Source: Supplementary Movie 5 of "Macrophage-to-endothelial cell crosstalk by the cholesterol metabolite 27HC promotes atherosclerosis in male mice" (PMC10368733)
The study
The authors delete genes in macrophages or in endothelial cells of male mice, give 27HC or block the enzyme that makes it, and examine blood vessels, including by intravital microscopy of leukocytes in the living animal.

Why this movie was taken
It is one of four conditions, control (ERαfl/fl) mice or mice lacking estrogen receptor alpha selectively in endothelial cells (ERαΔEC), each given vehicle or 27HC. This one is an ERαΔEC mouse given vehicle, by daily subcutaneous injection for 3 days. On day 4 the 4-week-old male was injected with rhodamine-6G to label leukocytes (shown here in green) and, under anaesthesia, its mesentery was exposed on a clear dish and the microvasculature recorded at 400x. Single panel; 450 frames. No clock or scale bar is visible in the frames supplied, and the frame interval is not stated.

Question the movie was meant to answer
How do labelled leukocytes move along or adhere to the vessel wall, and at what velocity, in a vehicle-treated mouse without endothelial ERα?

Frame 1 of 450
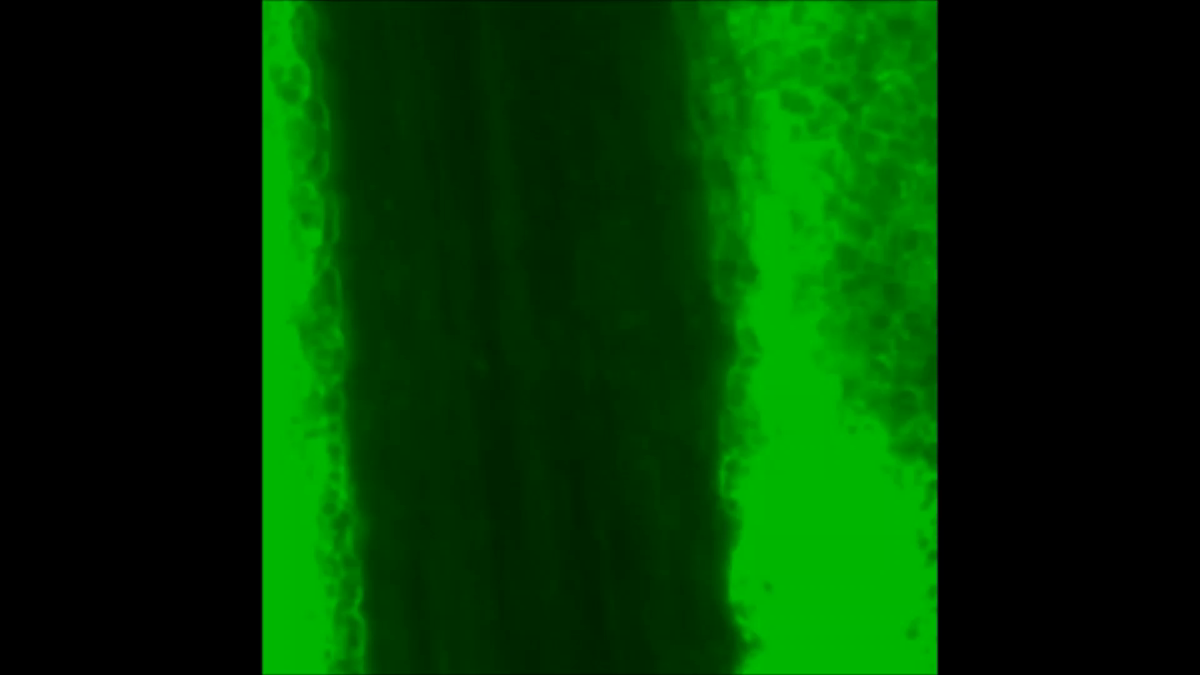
A mesenteric microvessel carries blood past its endothelium, the surface on which circulating leukocytes are captured. Rhodamine-6G collects in mitochondria, so leukocytes should shine while red cells, which have none, leave the wide lumen dark. The dye also stains cells of the wall and surrounding tissue, which line both margins and form a bright, cobbled mass to one side, perhaps fat or connective tissue.

In venules generally, endothelial P- and E-selectin form brief bonds that slow leukocytes to a roll. Chemokines then activate leukocyte integrins, which bind endothelial ICAM-1 and VCAM-1 and bring the cell to a firm stop. Slower rolling therefore signals a more adhesive endothelium. This mouse lacks ERα in its endothelial cells and received only vehicle, so it sets the baseline for testing whether 27HC acts on adhesion through that receptor.

At this moment the endothelium holds no leukocyte that I can clearly pick out along either luminal edge; the rounded outlines there seem to belong to the wall and adjacent tissue. Faint streaks run lengthwise through the lumen, probably blood in motion blurred during the exposure. This suggests a perfused vessel with little adhesion, but flow direction, rolling and velocity need later frames, and bright tissue could mask cells at the wall.

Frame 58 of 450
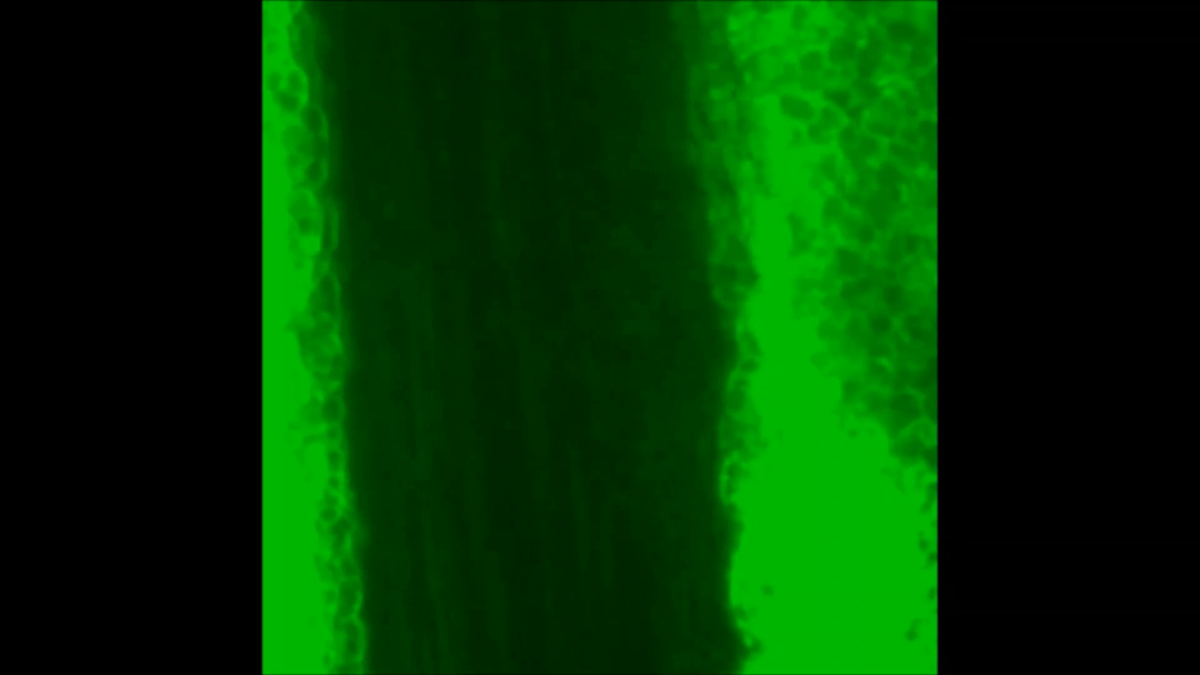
The endothelium catches one cell early, rolls it along and lets it go. A bright, compact cell, probably a leukocyte, appears in mid-lumen at frame 5 and travels downstream until frame 19. It settles to about 1% of a lumen width, a third of its own diameter, per frame. A few free cells can be followed between frames 8 and 10: they move the same way but cover roughly a third to a half of a lumen width per frame, so the bright cell goes tens of times slower. That braking fits selectin-mediated rolling on the near or far wall, which we view face-on. Its sudden appearance within the field suggests that it was captured there out of the stream. At frame 20 it is replaced by a streak downstream on its own line, so its bonds evidently failed and the flow carried it off.

A much fainter compact body creeps just ahead of it from frame 1 to frame 7, perhaps a platelet or an out-of-focus leukocyte.

From then to the current frame only streaks pass, and no leukocyte visibly accumulates along either margin. The vehicle-treated, ERα-deficient endothelium looks weakly adhesive so far.

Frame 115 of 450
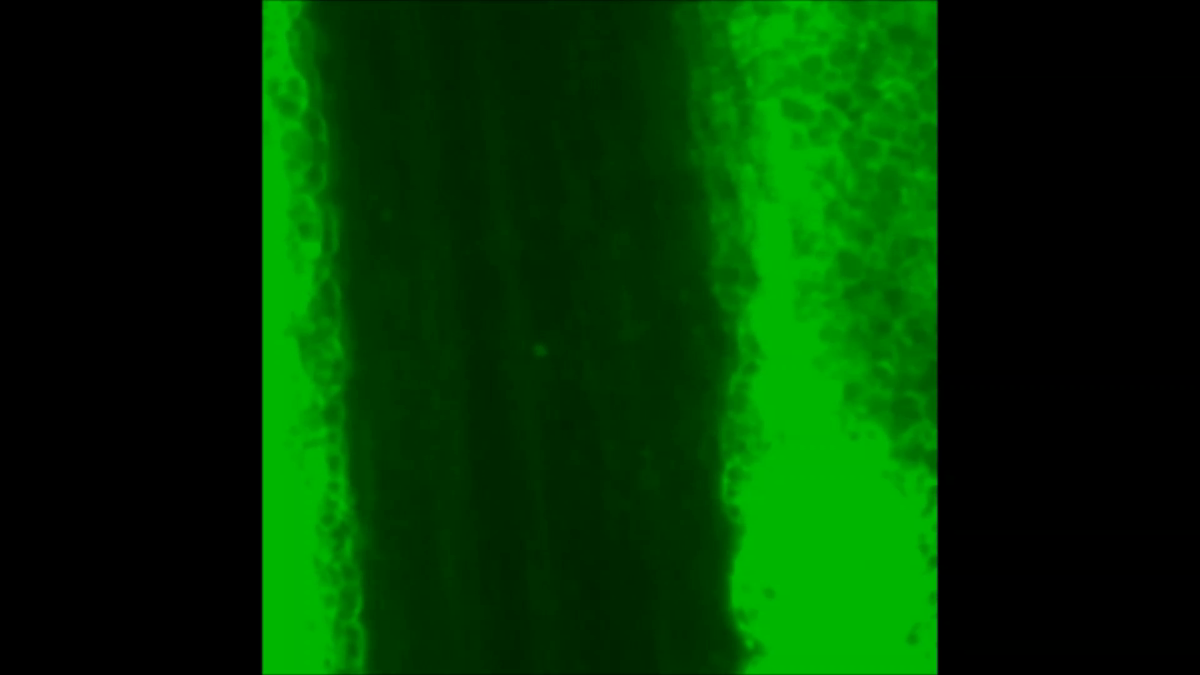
The endothelium now holds three cells, and its grip comes and goes. A faint, compact cell enters upstream at frame 65 and slows until frame 76. At frame 77 a matching cell lies on the same line about a third of a lumen width farther on. A step that long in one frame is free-flow speed, so the cell probably lost all its selectin bonds and was caught again. It then creeps at about 1% of a lumen width per frame, with one smaller skip near frame 88, and is still rolling now.

Two brighter cells follow from about frame 73. They separate at frame 88, smear as they speed up at frames 89 and 90, and by frame 91 lie side by side just ahead of the faint cell, creeping again. One is lost after frame 105; the other smears at frame 110 and is gone at frame 111. Their hop begins at almost the same level of the vessel as the faint cell's, which hints at a stretch of wall offering little to hold on to.

All three are about one-thirtieth of the lumen across, equal to the other bright cells, which favours leukocytes, although platelets remain possible. No cell arrests, so this ERα-deficient, vehicle-treated endothelium supports sparse, reversible rolling.

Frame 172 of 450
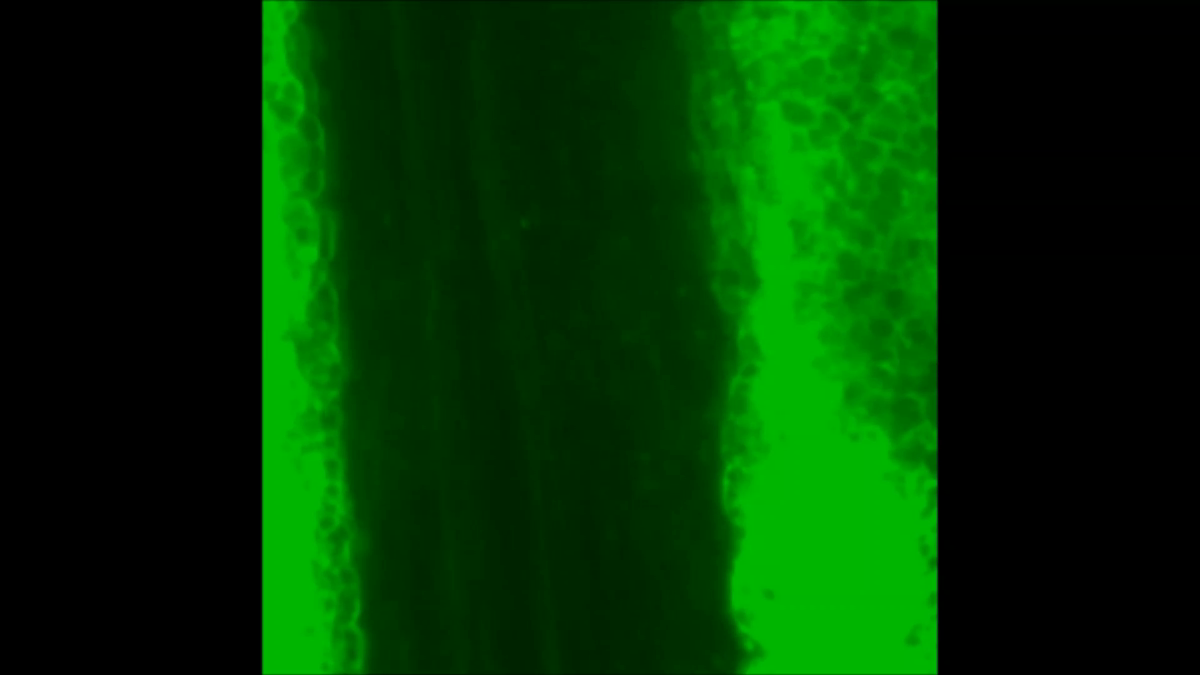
The endothelium releases the faint roller, stays almost empty, then catches a smaller cell. The faint cell creeps until frame 118 and is replaced at frame 119 by a weak streak just downstream, so it detached rather than arrested. Streaks alone fill the next 35 frames, and perfusion remains brisk.

At frame 154 a small, dim body, about two-thirds the width of earlier cells and perhaps a platelet or small leukocyte, is rolling near the upstream edge at about 1% of a lumen width per frame. It disappears after frame 163. At frame 166 a matching body lies about a third of a lumen width downstream on the same line, rolling again at about its former pace through the current frame. If it is one cell, it hopped between almost the same two levels of the vessel as the cell at frames 76 and 77. That repetition suggests two adhesive stretches of wall with a weakly adhesive gap between them. Nearer the cobbled tissue another cell touches only briefly, at frames 155 to 157, before smearing away.

A very faint spot near the margin opposite the cobbled tissue never rolls. It shifts slowly with the neighbouring wall, so it belongs to the tissue or is a cell stuck to it, and is not a camera artefact. Clear leukocyte accumulation is still absent.

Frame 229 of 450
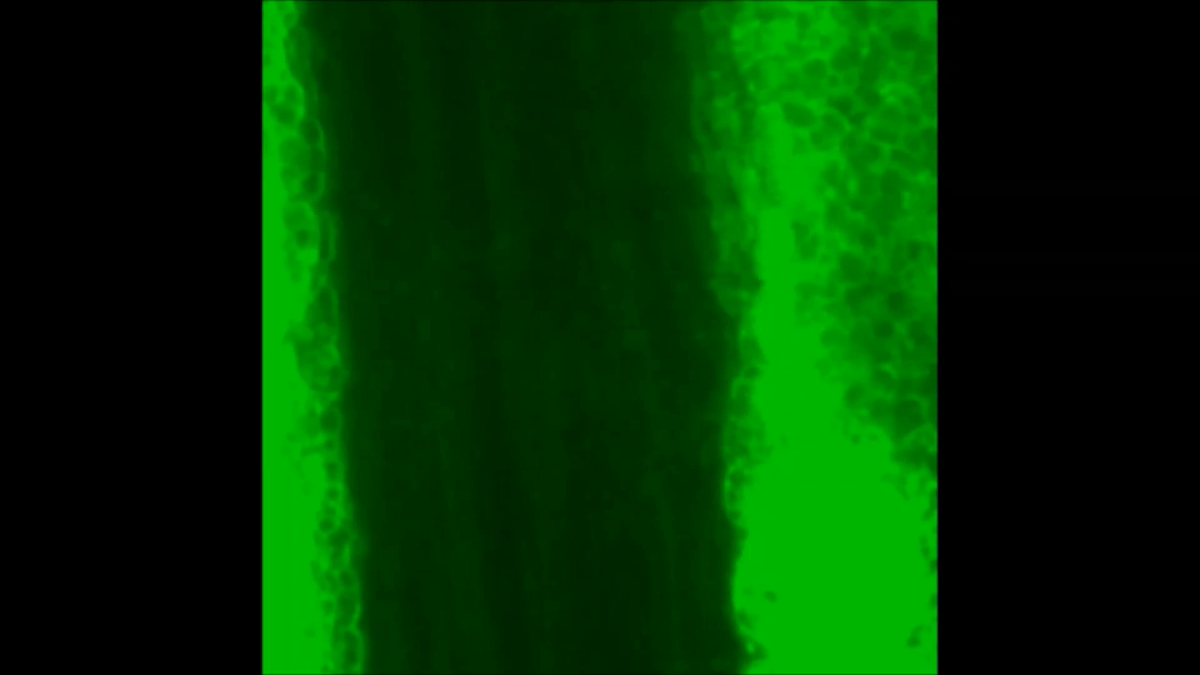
The endothelium rolls two more cells and then releases them. The small, dim cell of frame 172 creeps on until frame 201, covering about 40% of a lumen width. It skips ahead at two to three times its usual pace around frames 176 to 180 before slowing again, as expected if selectin bonds thin out and re-form. It is gone at frame 202, close to the level where the earlier mid-lumen rollers also let go.

A brighter cell, more convincingly a leukocyte, enters at frame 199. It rolls through frame 214, speeding up from about 1% to 1.5% of a lumen width per frame, and at frame 215 is replaced by a long streak on its own line. That streak shows that it was swept off rather than lost from focus. It leaves where the cells at frames 76 and 163 began their hops, which strengthens the idea of a less adhesive gap in the wall.

A different cell drifts through farther downstream at frames 215 to 217, slightly smeared, at about 12% of a lumen width per frame. It is probably unbound in slow plasma near a wall, yet still outpaces the rollers about tenfold. By the current frame no slow cell remains, and the ERα-deficient, vehicle-treated endothelium shows no arrest.

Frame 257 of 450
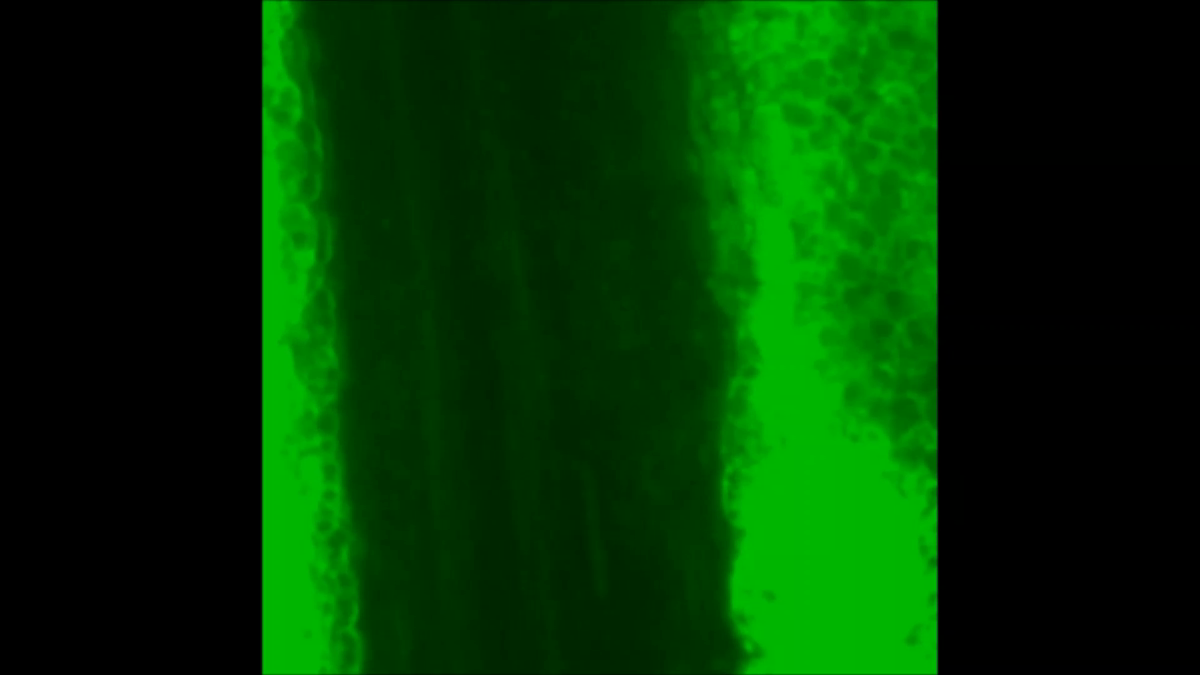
The endothelium, or the slow plasma beside it, carries a pair of cells along before they are swept off one at a time. A bright cell enters at frame 231 and others crowd in at frame 234. From frame 235 two travel in contact, taking turns in front, so the pair probably pivots as shear pulls on it. Each covers about 3.6% of a lumen width per frame, three to four times the pace of the steady single rollers. That could mean few, short-lived selectin bonds, or a doublet tumbling near the wall with little bonding. Two leukocytes stuck together or a platelet-leukocyte aggregate are both possible.

The pair breaks up at frame 244: one partner becomes a streak reaching far downstream while the other stays compact. The second keeps its slow pace for two more frames, then it too becomes a streak at frame 246. Such separate departures suggest that each cell had its own hold on the wall, which favours rolling over passive tumbling without proving it.

In the current frame a free cell smears over about one-third of a lumen width within one exposure. The vehicle-treated, ERα-deficient endothelium still gains no adherent cell.

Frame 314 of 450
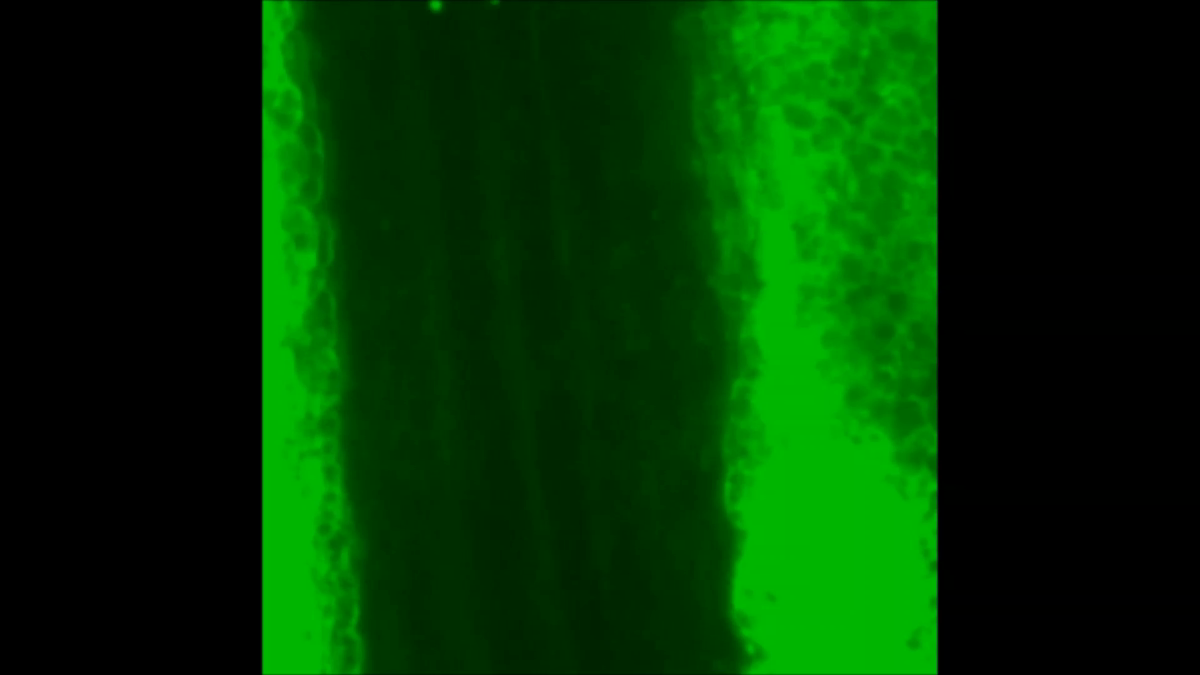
The endothelium holds one more cell and loses it gradually, while two others come into view. A bright, compact cell, probably a leukocyte, enters on the cobbled-tissue side of mid-lumen at about frame 280. It brakes at once to less than 1% of a lumen width per frame through frame 285, among the slowest rolling so far. From frame 286 it speeds up step by step, passing 4% of a lumen width per frame by frames 289 to 292. It smears at frame 293 and becomes a streak just downstream at frame 294. That progressive slip looks like selectin bonds breaking faster than new ones form, rather than one sudden rupture, though a local rise in flow could help.

Other labelled cells pass only as streaks during the same frames, so the slow cell differed from its neighbours in contact with the wall, not in a general slowing of the blood.

In the current frame two compact cells sit at the upstream edge, one only partly in view. The faint mark near the opposite margin keeps its place beside the wall, and this ERα-deficient, vehicle-treated endothelium still shows only sparse, brief contacts.

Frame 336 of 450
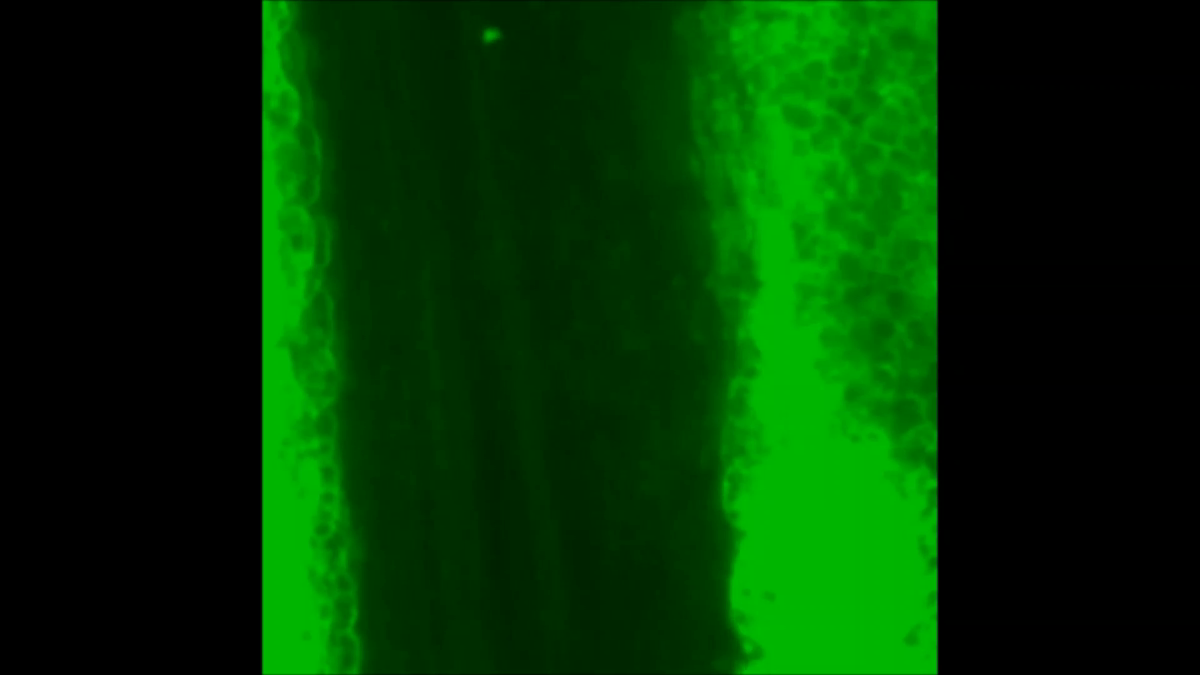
The endothelium rolls three cells in succession and releases two of them. Of the two at the upstream edge in frame 314, the brighter moves just under 2% of a lumen width per frame. It shows a tail at frame 320 and becomes a streak at frame 321, so its hold failed within about one frame. The dimmer one, nearer mid-lumen, stays in contact longer, at about 1.4% per frame through frame 332, and only a faint smear lies ahead of its place at frame 333. It lets go at almost the same level of the vessel as the bright cell of frame 214 and the hopping cells before that.

A bright cell, probably a leukocyte, follows from frame 325 on a neighbouring track at just under 1% per frame, about two-thirds of that pace, and remains in view. These single cells travel two to four times slower than the touching pair, while streaked free cells pass nearby. Such small, regular steps fit selectin bonds forming at the front as rear bonds break, and the speed differences may reflect bond number or cell size.

No cell stops, so this ERα-deficient, vehicle-treated endothelium allows rolling without visible progression to integrin-mediated arrest.

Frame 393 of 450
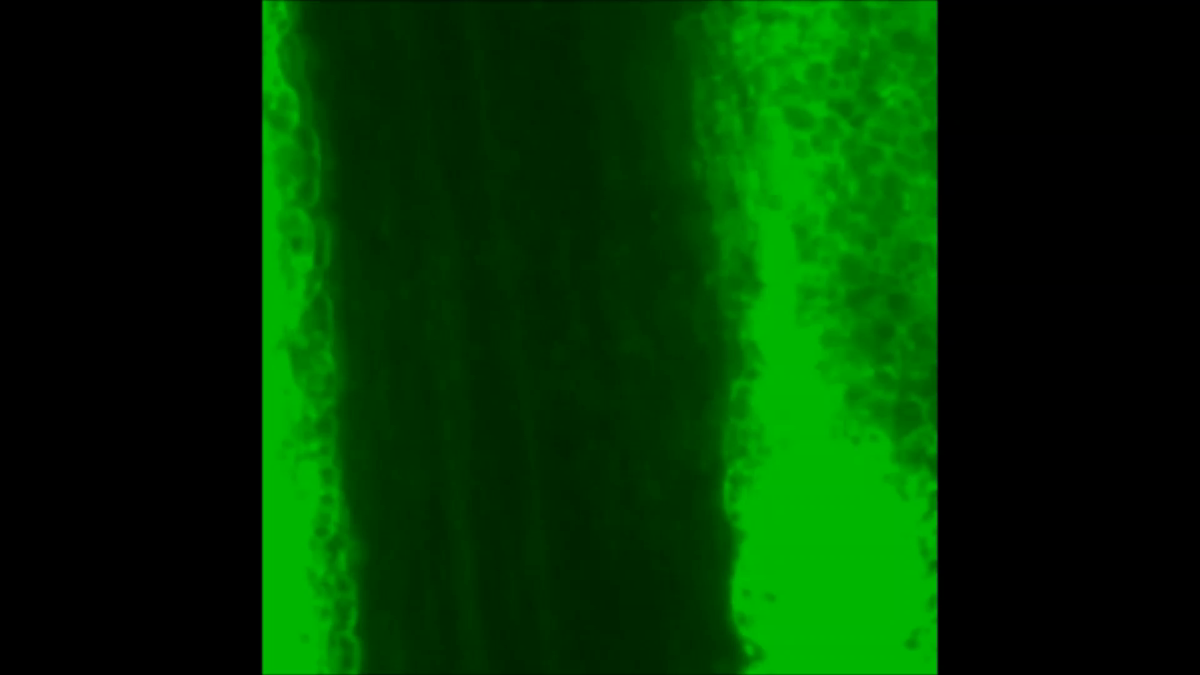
The endothelium loses one cell and catches it again. The bright roller of frame 336 creeps until frame 348, at about 1% of a lumen width per frame. A tail grows from it at frame 349, and at frame 350 it lies nearly a third of a lumen width downstream, slow once more. Rolling neutrophils jump about 2 µm when a tether breaks [PMC8230032]. This hop spans about nine cell diameters, so the cell probably came free entirely and re-tethered. A faint speck stays where it left for two frames, perhaps a fragment of tether or a platelet.

The cell then slips faster, reaching about 5% of a lumen width per frame by frames 361 to 363, looks stretched, and brakes again until frame 375. At frame 376 it becomes a streak. Both the hop and the final release lie at levels where earlier mid-lumen cells hopped or let go, which favours patchy adhesiveness of the wall over chance.

Two smaller cells, possibly platelets, pass nearer the cobbled tissue at frames 366 to 373 and 370 to 378, at about 3% of a lumen width per frame. By the current frame only streaks and the faint mark beside the wall remain. Slowing never became arrest in this vehicle-treated, ERα-deficient endothelium.

